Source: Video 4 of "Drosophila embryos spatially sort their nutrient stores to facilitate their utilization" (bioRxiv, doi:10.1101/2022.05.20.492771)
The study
Mothers load Drosophila eggs with fat in lipid droplets, protein in yolk vesicles and glycogen in glycogen granules. The authors use electron microscopy, staining and live imaging to ask where each store is during early development, in wild type and in mutants.

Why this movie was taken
It follows glycogen in a living embryo that carries no mutation in the lipid droplet or yolk genes studied. A YFP exon inserted in the endogenous Glycogenin gene tags Glycogenin, the protein at the core of glycogen particles; YFP is shown in greyscale and marks glycogen granules. Black circles near the surface are peripheral nuclei. Single panel, confocal time-lapse, one frame per 15 min, 9 frames, about 2 h. Scale bar 100 µm. Stage labels are printed, from Stage 4 (syncytial) to Stage 6 (gastrulation); the caption instead says it starts in stage 1-2. The caption says a subcortical plane; the text describes what seems to be this movie as about 40 µm below the surface.

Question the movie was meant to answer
Where are the glycogen granules in the embryo and what do they look like, and does either change over this period?

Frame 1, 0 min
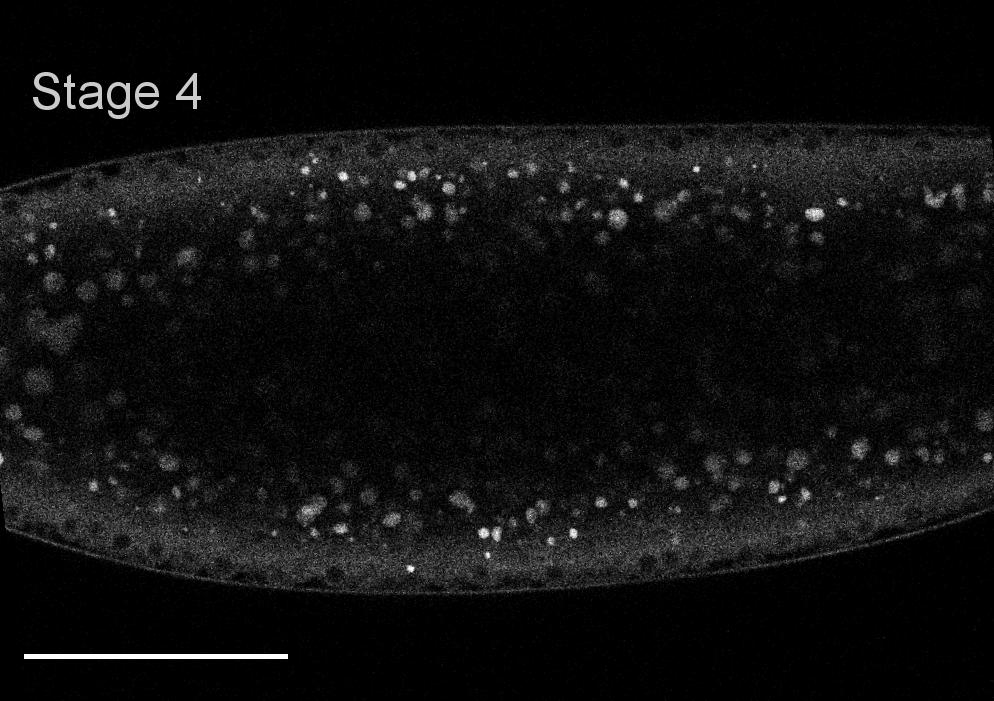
This Drosophila embryo is still a syncytium: its nuclei divide in one shared cytoplasm and have reached the surface, with no complete cell membranes between them yet. It lives on stores its mother packed into the egg, namely fat in lipid droplets, protein in yolk vesicles and glucose as glycogen. Glycogenin primes each glycogen particle and stays at its core, so Glycogenin-YFP reports where glycogen lies, although the diffuse signal may include dispersed particles or free protein. Known from other work, cytoskeletal and motor-driven transport sorts organelles between the clear periplasm and the central yolk before cells form. The movie asks whether glycogen granules are sorted too, and whether they change in size or shape through cellularization and gastrulation.

Now, nuclei exclude YFP and line the cortex as dark circles, which supports the printed Stage 4 over the caption's stage 1-2. The outer periplasm holds a diffuse Glycogenin haze but few granules. Distinct granules, roughly 2-8 µm across and mostly rounded, become common 14-19 µm below the surface, where they mingle with the inner haze and the outer yolk, so glycogen already appears largely kept from the nuclear layer. Near the visible end, one lobed body of about 14 µm shows that large irregular glycogen exists from the start. The interior looks nearly empty, but yolk scatters light and deeper granules look dimmed and blurred, so glycogen there is probably underestimated.

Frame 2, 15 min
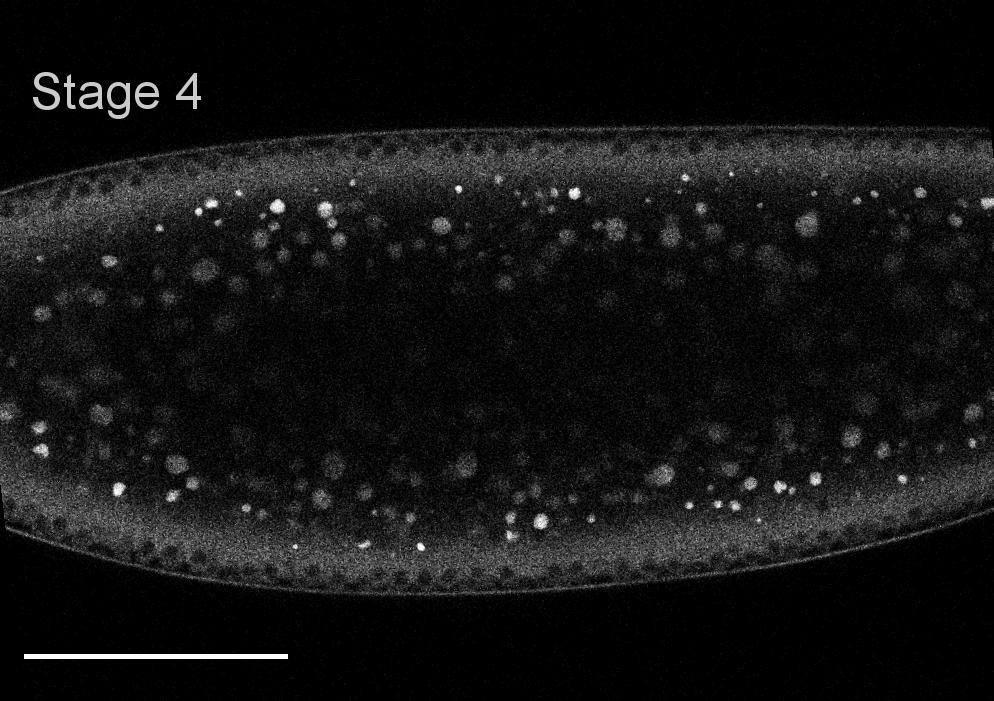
The syncytial embryo is probably one round of nuclear division further on: nuclei now sit in a more crowded cortical row than at 0 min, and later syncytial cycles are known to last roughly 10-20 min. No division was caught between frames.

Glycogen is being cleared from the cortex. The outer limit of the granule zone has retreated from roughly 14-19 to 18-22 µm below the surface, leaving a brighter, more even band of Glycogenin haze with fewer granules in it. Most granules still lie in the outer yolk, with a few small, bright ones at its border.

The granules have changed arrangement so much that individuals cannot be matched, so they are not anchored. Cortical contractions drive strong cytoplasmic flow in cycles 4-6, but flow is known to be much smaller from cycle 7 onward (PMC10645513), so weaker flow, pushing by microtubules or movement through the optical plane could each contribute. Their size range and rounded shape look similar, giving no clear sign of growth, fusion or glycogen use.

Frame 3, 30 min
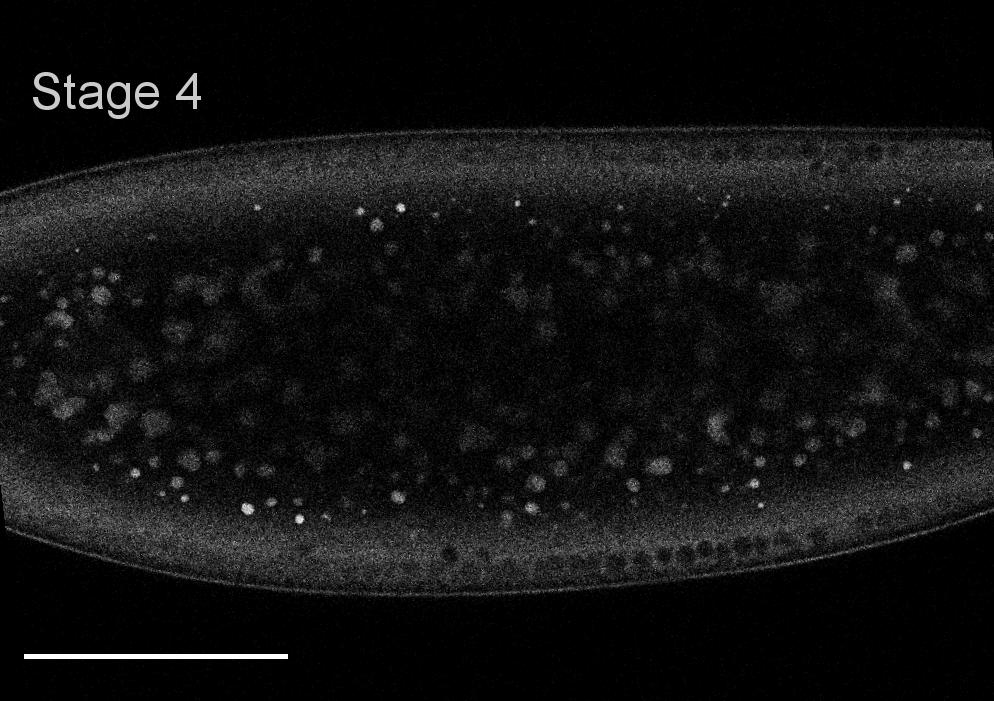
The nuclei are probably passing through a wave of division. Their dark outlines remain along stretches of cortex on both sides away from the visible end but have largely vanished toward that end. In syncytial blastoderm embryos mitotic waves start at the poles (PMC3616919), and the nuclear envelope becomes leaky, so Glycogenin-YFP could enter dividing nuclei and erase their outlines. A tilt out of the focal plane could also hide them.

The granules have shifted inward again, now on both flanks, with their outer limit at about 26-28 µm, so a wider gap separates them from the periplasmic haze. More dim granules now occupy the central yolk, so its earlier emptiness did not mean a fixed absence of glycogen. The retreat was already under way at 15 min, so it need not depend on this division. Radial microtubules below the cortical nuclei, proposed to push yolk vesicles inward at this stage, could displace glycogen in the same way; cytoplasmic flow or displacement through the focal plane could contribute, and none of these is labelled. Some granules near the end form irregular clumps; they may simply be touching or overlapping, so fusion is not established.

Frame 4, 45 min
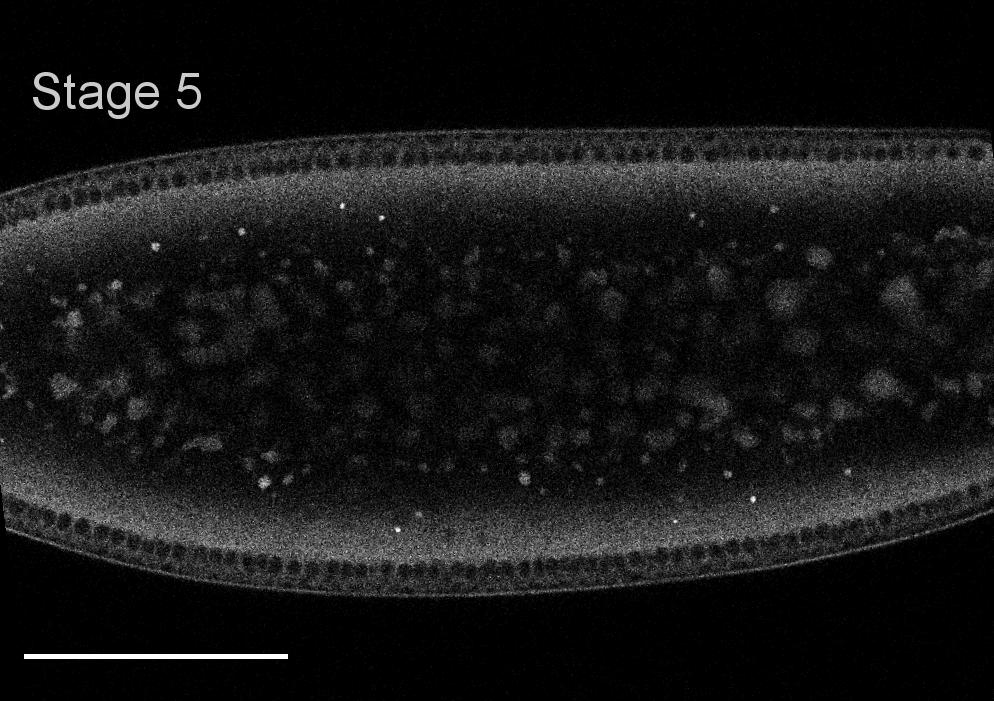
The embryo has entered the long interphase of cycle 14, when membrane normally grows down between nuclei to make cells; no membranes are labelled here. Small, closely spaced nuclei now form a nearly continuous row along both flanks, including the stretches where they had vanished. The row holds about one and a half times as many nuclei per length as at 15 min, close to what one doubling across a surface would give, which supports the division reading at 30 min over a tilt.

The cortex has become layered: Glycogenin is relatively dim around and above the nuclei, with a brighter diffuse band starting sharply beneath them. Cellularizing cytoskeleton and nuclei probably occupy the apical space, leaving dispersed Glycogenin in the basal cytoplasm.

Distinct granules keep retreating. Most now begin 32-39 µm below the surface, with a few small, bright ones left near the band. Toward both ends of the view, patches of yolk can be recognised from 30 min after shifts of only a few micrometres, so the yolk has begun to settle. Larger, uneven bodies and one elongated body suggest clustering or fusion, but overlapping granules and changes of focal depth could produce the same shapes. Glycogen use is not evident.

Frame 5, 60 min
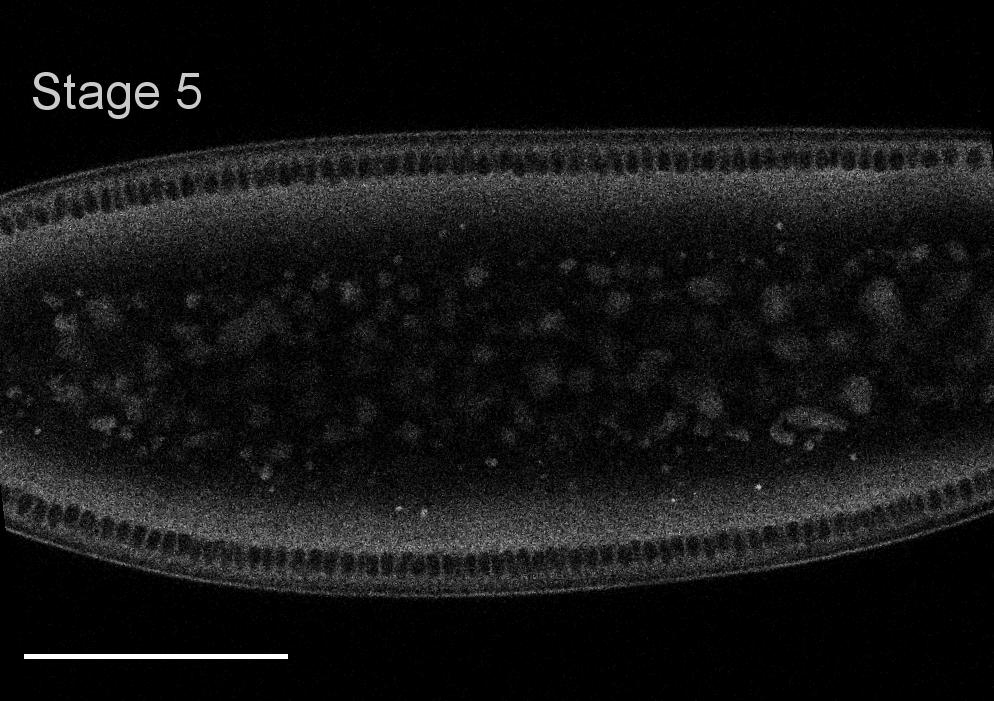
The embryo is progressing through cellularization: its nuclei have changed from round to clearly elongated, roughly twice as long as wide and perpendicular to the surface. Known from other work, microtubules and the lamina-associated protein Kugelkern drive this elongation during cycle 14. Thin strips of Glycogenin-containing cytoplasm now separate the nuclei, but the advancing membranes are unlabelled. The bright basal band begins deeper, at the new nuclear bases, and the main granule zone has moved inward again, to about 44-51 µm below the surface.

In the yolk, most large granules can now be matched to their previous positions. Those from the visible end to mid-embryo moved only 0-3 µm, while those farther along moved 5-9 µm toward the visible end. The yolk is therefore calmer than during the rapid nuclear cycles, as a slow drift rather than complete rest.

Near one flank, an elongated body and a curved one lie where separate smaller granules sat before. This strengthens the case for clustering or deformation, perhaps fusion, though 15-min gaps and focal shifts leave merging unproven. Glycogen shows no clear loss.

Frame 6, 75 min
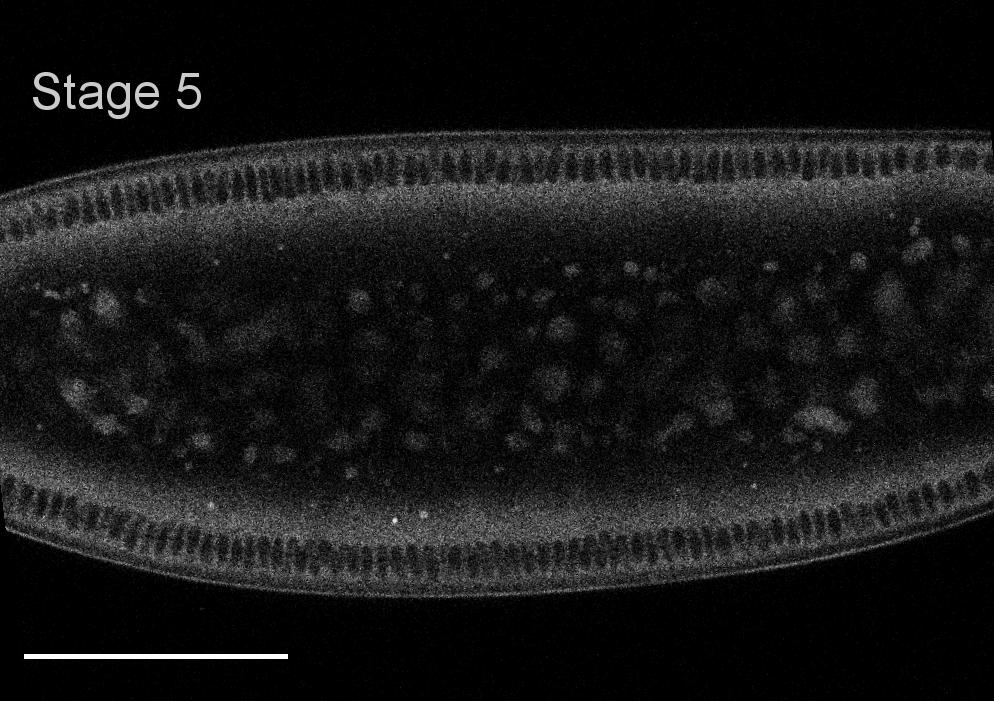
The embryo continues cellularizing, and its nuclei have lengthened from about 8 to 12 µm while staying narrow. Longer strips of Glycogenin-containing cytoplasm separate them, and the strip above them has brightened. The bright basal band again starts deeper, just below the nuclear bases, and looks narrower along one flank. Lengthening nuclei and ingrowing membrane probably take up more of the cortex, though the membranes remain unlabelled.

The yolk is at its calmest: almost the whole field can be matched to 60 min, displaced together by only about 1-4 µm, and the main granule zone stays about 50 µm below the surface, so inward clearing has largely stopped in this plane. Two small, bright granules at the inner fringe of the basal band moved no more than about 5 µm, so exclusion from this cytoplasm is not absolute; they may be held locally or simply sit where flow is weak.

The curved body near one flank is now more compact, as expected if clustered or fused glycogen is rounding up, although rotation or a focal shift could also explain it. Several granules near the visible end look brighter and some elsewhere dimmer, which favours movement through focus over general glycogen use.

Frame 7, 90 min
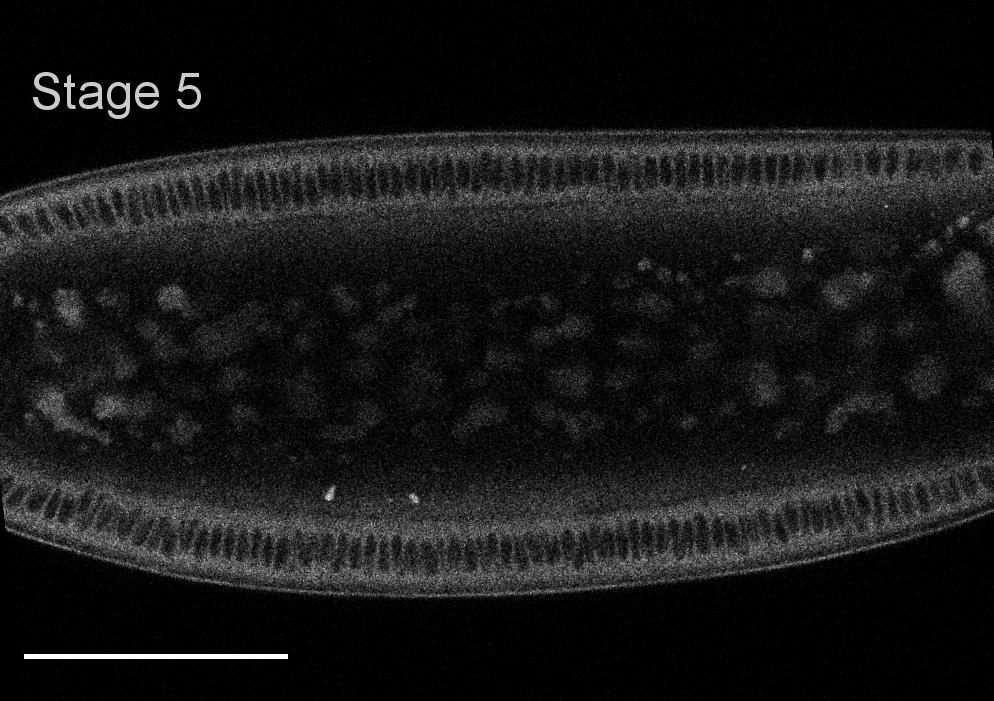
The embryo is in late cellularization. Its nuclei have barely lengthened since 75 min but sit slightly deeper, beneath a still brighter apical strip of Glycogenin. The basal band has dimmed along one flank and narrowed along the other, leaving a thin brighter edge just under the nuclei. Dispersed Glycogenin or its cytoplasm has probably shifted apically as the forming cells enlarge, although the membranes are unlabelled.

The yolk is moving again, and in a coordinated way: it parts from a nearly still region near mid-embryo. Glycogen bodies on the visible-end side moved about 8-14 µm toward that end, while those on the other side moved the opposite way by distances rising to about 20 µm. A flow this ordered points to a tissue-scale force rather than local jostling; tissue thickening or early contraction outside this plane could drive it.

Near the visible end, a large granule now has a tail where separate bodies lay, suggesting contact or stretching; fusion remains unproven. The formerly compact body near one flank travelled with the yolk and appears irregular and curved again, weakening the rounding-up reading. The two bright granules by the basal band, if they are the same pair, are farther apart and deeper, so they were not lastingly anchored. Granules still avoid the nuclear layer.

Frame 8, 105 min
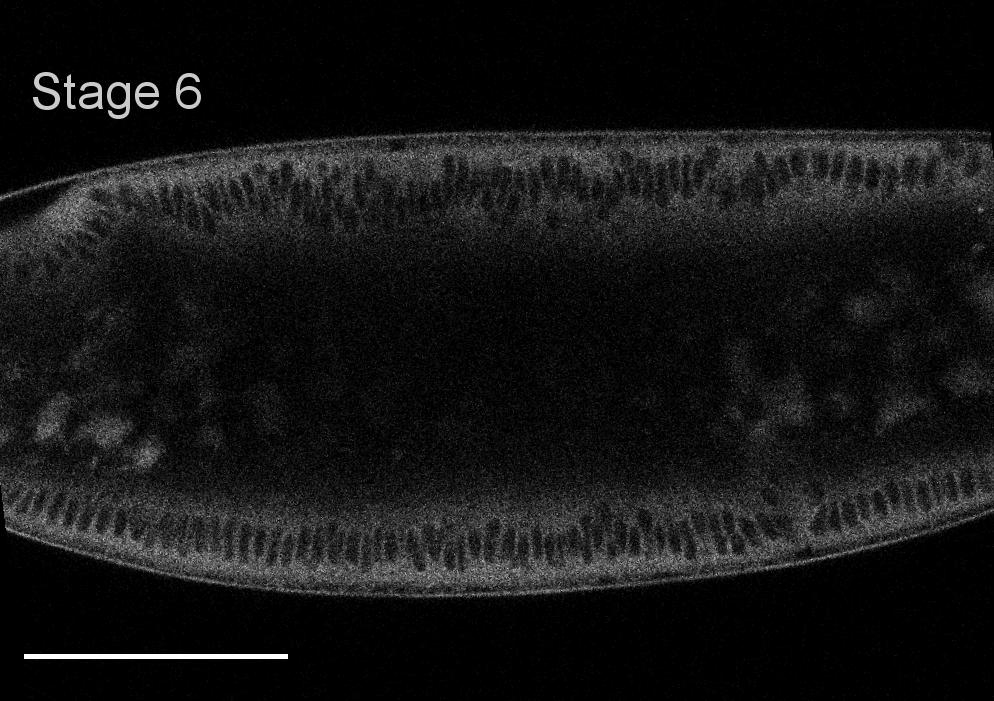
Gastrulation has begun: the nearly regular cortical row of 90 min is now bending and becoming disordered. Near one end, the surface has pulled away from the eggshell and nuclei have moved inward beneath Glycogenin-rich apical cytoplasm. Along that flank, nuclei lie at staggered depths, while a local break with a small surface notch interrupts the opposite row. Known from other work, myosin-driven apical constriction and cell shortening start such folds; these may be posterior invagination and the cephalic furrow, but orientation and membranes are unmarked.

Granules have almost disappeared from the mid-embryo yolk in this plane but remain toward both ends. The parting flow seen at 90 min continues: patches that can tentatively be matched moved a further 10-15 µm away from mid-embryo in opposite directions, and mostly several micrometres away from the folded flank. The folding tissue therefore probably displaced glycogen along the embryo or out of focus; greater scattering by thicker tissue could also dim it. Such regional loss does not establish glycogen use.

Near the folded end, three large, separate bodies lie near where the tailed granule and its neighbour were. The yolk there may have shifted by about 20 µm, so they cannot be matched with confidence, and whether the tail was stretched, broken or only overlap stays open. The two bright granules by the basal band are gone from view, and granules still avoid the nuclear layer.

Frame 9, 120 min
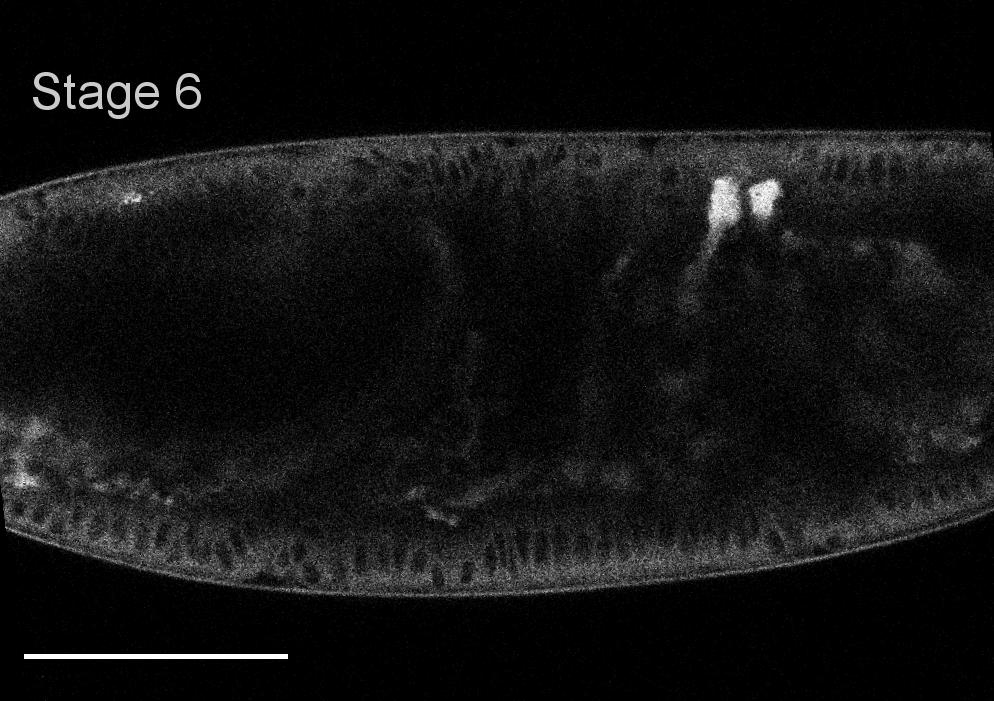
Gastrulation is now reshaping the yolk, and glycogen is probably deforming with it. Two large, very bright Glycogenin bodies, roughly 11 µm wide and 14-20 µm long, lie in a gap in one flank's nuclear row, where no comparable bodies were visible at 105 min. Their outer ends reach the depth of the neighbouring nuclei, and one draws out inward into a tail about 30 µm long. Without a membrane marker, they may sit beneath a locally thinned or tilted cell layer, or in a fold. Elsewhere, dim strands and thin curved sheets cross the mid-embryo around large dark regions; they could be stretched glycogen or Glycogenin-bearing cytoplasm between yolk and tissue. Beaded glycogen lines the inner edge of the opposite flank.

Moving tissue and yolk probably squeeze and stretch soft glycogen bodies, which may cluster or fuse. The bright pair is about as bright as the brightest near-surface granules of 0-15 min, so it probably flowed into focus under less scattering yolk; synthesis this fast seems less likely. The bright bodies favour displacement over consumption at 105 min, though total content cannot be judged.

The gap at the visible end has closed: tissue again abuts the eggshell there, probably as the fold moved on with germ-band extension. The nuclear rows are patchier and many nuclei rounder, fitting cell rearrangement or tilting. One small, bright cluster also lies at or within the cells' inner edge, so glycogen is no longer clearly below the nuclear level everywhere.

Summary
This embryo progressively clears visible glycogen granules from its cortex into the yolk while the cortex builds cells. At 0 min, mostly rounded Glycogenin-YFP granules began 14-19 µm below the surface, beneath the syncytial nuclei. The outer limit of the granule zone then retreated steadily, to about 27 µm at 30 min and about 50 µm by 60-75 min. Microtubule-based displacement, proposed for yolk vesicles at this stage, or cytoplasmic flow could drive this; neither is labelled. At 30 min nuclear outlines had vanished along part of the cortex, probably during a mitotic wave. From 45 to 90 min, in cycle 14, nuclei were more numerous and then elongated, and a diffuse Glycogenin band lay beneath them. The yolk calmed until 75 min, then parted from mid-embryo toward both ends by up to about 20 µm at 90 min. At 105 min gastrulation bent the cell layer and mid-embryo granules largely left the plane as this flow continued. At 120 min dim strands and sheets crossed mid-embryo, and two large, bright bodies, one with a long tail, lay in a gap in one nuclear row. Tissue and yolk movements probably moved and stretched them. Glycogen consumption was not demonstrated.

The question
The movie answers this partly. Location is clear for this plane until cellularization ends: distinct granules lie outside the nuclear layer and move from the outer zone (0 min) to deeper yolk (60-90 min), consistent with their known sorting to the central yolk cell (PMC10449164). During gastrulation the pattern breaks up, and at 120 min two large bodies and a small cluster reach nuclear depth, without membranes to say whether they are inside cells. Appearance also changes: granules mostly 2-8 µm at 0 min give way to more bodies of 9-13 µm and less rounded shapes by 60-90 min, and to a stretched form at 120 min. A lobed body of about 14 µm was already present at 0 min, so irregular shape is not wholly new. The cause is unresolved. Fusion, clustering, deformation, overlap and deeper bodies coming into view remain possible, and one plane of one embryo, sampled every 15 min through scattering yolk, cannot give total glycogen.

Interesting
1. Glycogen bodies may be soft, possibly liquid-like. More were irregular by 60-90 min, and one bore a long tail at 120 min. Moderately confident that they deform; low confidence in fusion, since no merger was followed and the tailed body of 90 min could not be matched securely at 105 min. Test with fast volumetric imaging, photobleaching within granules, and electron microscopy for a bounding membrane.

2. A dispersed Glycogenin pool follows cortical architecture, brightening apical to the nuclei by 75-90 min as the basal band dims or narrows. It could supply new cells with glycogen or be free protein. Confident in the pattern, unsure of its content. Test with glycogen staining, a free-YFP control, and blocked cellularization.

3. The yolk parts from mid-embryo toward both ends at 75-105 min, before and as folding becomes visible in this plane, and glycogen travels with it. Early gastrulation forces could therefore redistribute the store along the body. Confident in the flow at 90 min, unsure of its driver. Test by imaging yolk flow while blocking apical constriction.

4. A few bright granules escape exclusion: two at the inner fringe of the basal band (60-90 min), and the bodies at nuclear depth at 120 min. Some cells might inherit glycogen. Low confidence, as the sets cannot be linked. Test with a membrane marker and photoconvertible Glycogenin.

